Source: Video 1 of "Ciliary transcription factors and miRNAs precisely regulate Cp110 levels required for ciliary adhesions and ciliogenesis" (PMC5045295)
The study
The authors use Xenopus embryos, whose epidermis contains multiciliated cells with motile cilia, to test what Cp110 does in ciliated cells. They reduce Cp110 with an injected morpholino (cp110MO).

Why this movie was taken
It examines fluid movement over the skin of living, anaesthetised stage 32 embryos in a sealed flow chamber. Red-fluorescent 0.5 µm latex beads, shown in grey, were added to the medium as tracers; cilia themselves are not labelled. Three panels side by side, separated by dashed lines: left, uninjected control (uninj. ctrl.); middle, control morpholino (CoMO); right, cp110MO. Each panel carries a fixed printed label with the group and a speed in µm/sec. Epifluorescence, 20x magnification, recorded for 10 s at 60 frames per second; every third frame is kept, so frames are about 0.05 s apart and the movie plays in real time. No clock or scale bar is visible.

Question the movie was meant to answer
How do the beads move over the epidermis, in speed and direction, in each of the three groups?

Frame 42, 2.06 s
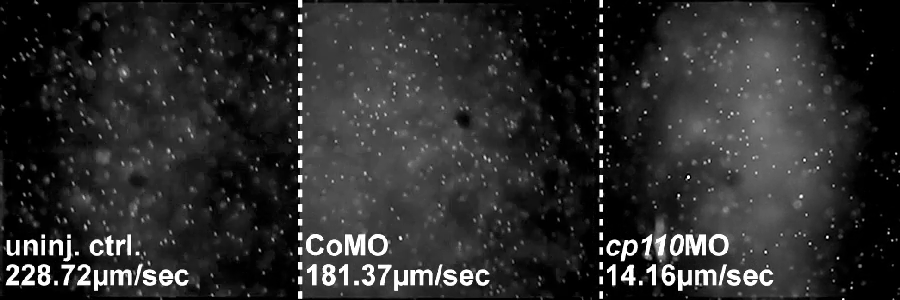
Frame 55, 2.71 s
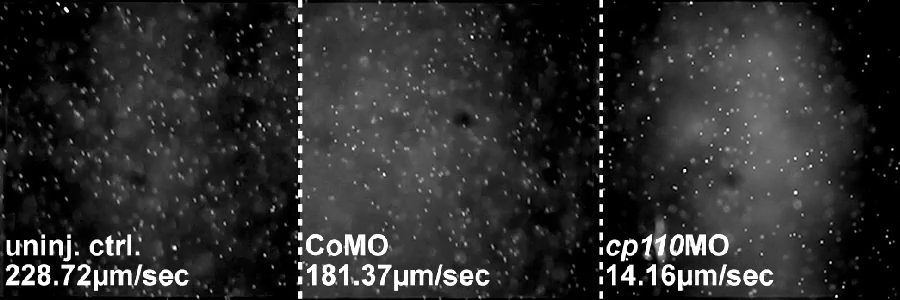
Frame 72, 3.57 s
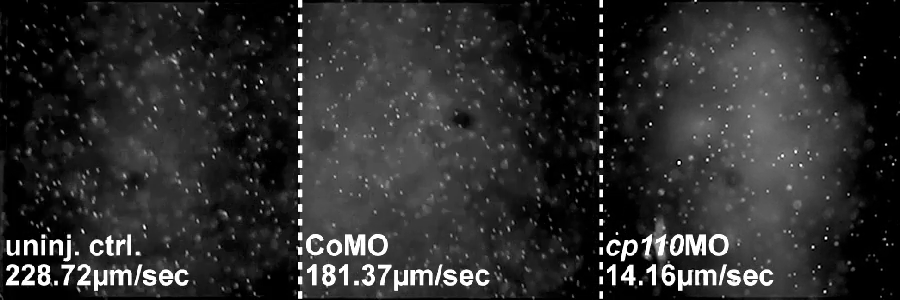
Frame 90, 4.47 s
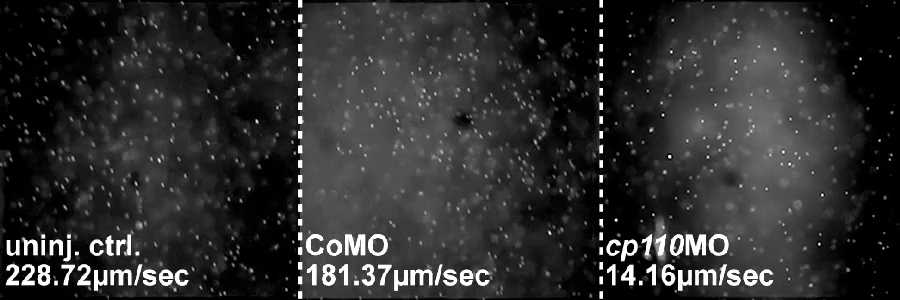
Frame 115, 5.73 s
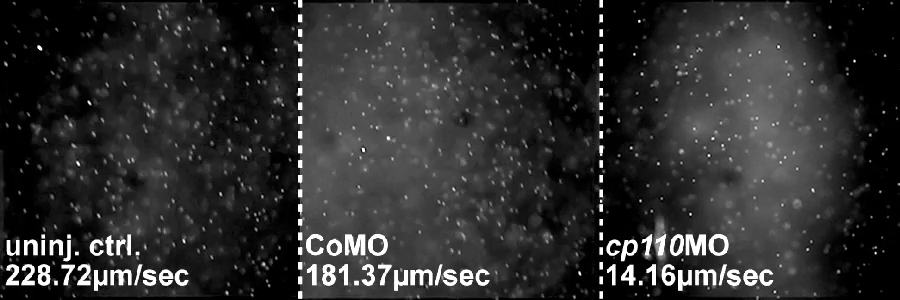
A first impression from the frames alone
Slow, persistent, convergent local currents remain over Cp110-depleted skin. Seen: beads are neither still nor jittering at random. Close neighbours creep together along curved paths, and patches tens of micrometres apart move in different or opposite directions. Streams gather at two or more sites roughly 60 µm apart, using the printed control speeds as scale, and keep much the same pattern for the whole recording. Established: in nearly incompressible fluid, in-plane convergence needs flow out of the plane, which fits beads fading from focus at these sites. Inference: each site may be a multiciliated cell (MCC) with a few residual or misoriented cilia acting as a micropump, so knockdown would break one pump into uncoordinated local stirrers. Alternatives are thermal convection from the illumination, electro-osmotic or diffusiophoretic motion near ion-transporting cells that strong flow normally hides, and chamber leakage bent by the body.

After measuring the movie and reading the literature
Slow, steady local currents over Cp110-depleted frog skin
In the one embryo filmed with reduced Cp110, fluid over the skin does not stop but creeps in a patchwork of curved local streams that stays much the same for ten seconds, a pattern the paper already prints as lost direction; what drives it was not tested.

What drives these currents cannot be decided from this movie: there is no embryo with paralysed cilia, no empty chamber, no labelled cilia, and only one Cp110-depleted embryo.

What is seen is clear. Normal frog embryonic skin works as one conveyor, and in both control panels beads share one direction (order above 0.99). Over the depleted skin 655 tracked beads drift slowly along smooth curves, median 6.8 px/s, about 10 µm/s at the figure's scale. Close neighbours agree in direction and agreement is nearly gone by 80 px. The map lasts: between the two halves velocity correlates at 0.97-0.98 and divergence at 0.86. With separate beads in each half divergence still correlates at 0.69, against a shuffled maximum of 0.24.

The stronger claim, convergence on fixed sites, holds only in part. Broad zones of convergence persist, but exact sinks repeat weakly: 2 of 7 strong ones, and 2 of 11 overall, no better than chance. Disjoint beads do slightly better, 3 of 10 and 5 of 15. Of three main sinks, one draws fluid from nearly all sides; the second is a one-sided front. Sink depth is within the shuffled range. Focus fading is not specific to sinks, though tracks do end preferentially in convergent zones. Flow out of the plane is inferred from continuity. The two strongest sinks are about 135-150 µm apart by scale bar and bead diffusion, not 60; nearest neighbours among all sinks are about 57-127 µm apart.

The likeliest driver, about 70%, is residual cilia. About half of 46 morphant multiciliated cells still move without common direction, most of 127 keep some cilia, and the companion movies show sparse, mixed beating. Untargeted normal cells remain and may contribute. One sink per cell is unlikely, since cells lie about 30-40 µm apart, though smoothing may hide cell-sized sinks. No beat rhythm was found; a 3.9 Hz peak was whole-field shake. Convection is the main rival; a brightness comparison gives only weak evidence against it.

The paper prints this very field in Fig. 1A, calls it loss of directionality and implies disordered beating as the cause. It does not mention persistence or convergence. Local microflows from domains of cilia orientation are described in mouse ventricle (PMC11870595), and Xenopus ciliated cells as local forces in PMC7616087. What remains new is measurement of a published picture in one embryo, so I score it low.

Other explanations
1. Thermal or density convection in the sealed chamber: about 15%. For: slow, steady, sources and sinks. Against: irregular; divergence hardly follows panel brightness (rho = -0.10) and speed does not (0.03). Brightness is a poor stand-in for heating, so this is weak evidence. Untested.
2. Chamber leak bent by the body: about 7%. Against: neighbouring streams oppose; mean vector 2.6 px/s. Untested.
3. Ion- or charge-driven bead motion near ionocytes: about 4%. Against: about 10 µm/s over about 100 µm is fast for this (inference). Untested.
4. Tracking, codec or shake artefact: under 2%. Against: disjoint tracks repeat the map and the authors' own projection shows the same curves.
5. Within the ciliary explanation, untargeted normal MCCs rather than morphant cells do most of the driving: about 30%. Cannot be separated here.

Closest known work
Nearest: PMC5045295 (source, opened): same field printed in Fig. 1A, same implied cause. Left as new: only the numbers (stable map, patch size, scale), from one embryo.
PMC11870595 (opened, passages): mouse ventricle, local curved microflows set by domains of cilia orientation, and turbulent areas in nNOS knockout; same kind, other tissue.
PMC7616087 (opened, passages): Xenopus MCC bundles as active vortices equal to a local force; normal embryos, no knockdown.
PMC8008965 (opened, passages): nNOS knockout trachea, uncoordinated beating, poor bead directionality.
PMC12155070 (opened, passages): Pkp3 morphant Xenopus, slower beads and docking defects; speeds only in passages read.
PMC12110593 (opened, passages): Xenopus bead flow after drug-induced cilia loss; speeds in the passages, movies not viewed. Its movies may be the nearest cilia-free control.
PMC9988884 (opened, passages): Xenopus Wnt and ciliary beating; passages concern gliding and beating, no flow map.
PMC5799192 (abstract only; word search had no match): mucus swirls in human airway cultures.

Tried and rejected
Fixed point sinks: repeat weakly, 2 of 7 strong and 2 of 11 overall. All-round inflow: 1 of 3. Sink depth against shuffle: not beyond chance. Focus loss near sinks: not sink-specific. Ciliary rhythm: a 3.9 Hz peak was whole-field shake. Counterflow in depth, dim against sharp beads: same direction, median cosine 0.97, 7% opposed; this does not support recirculation within the imaged depth. Divergence against brightness: rho = -0.10. Scale from printed speeds: rejected by scale bar and diffusion. Unresolved: at the figure's scale the controls move about 390-590 µm/s, above the printed 181-229, so the absolute scale keeps some doubt.

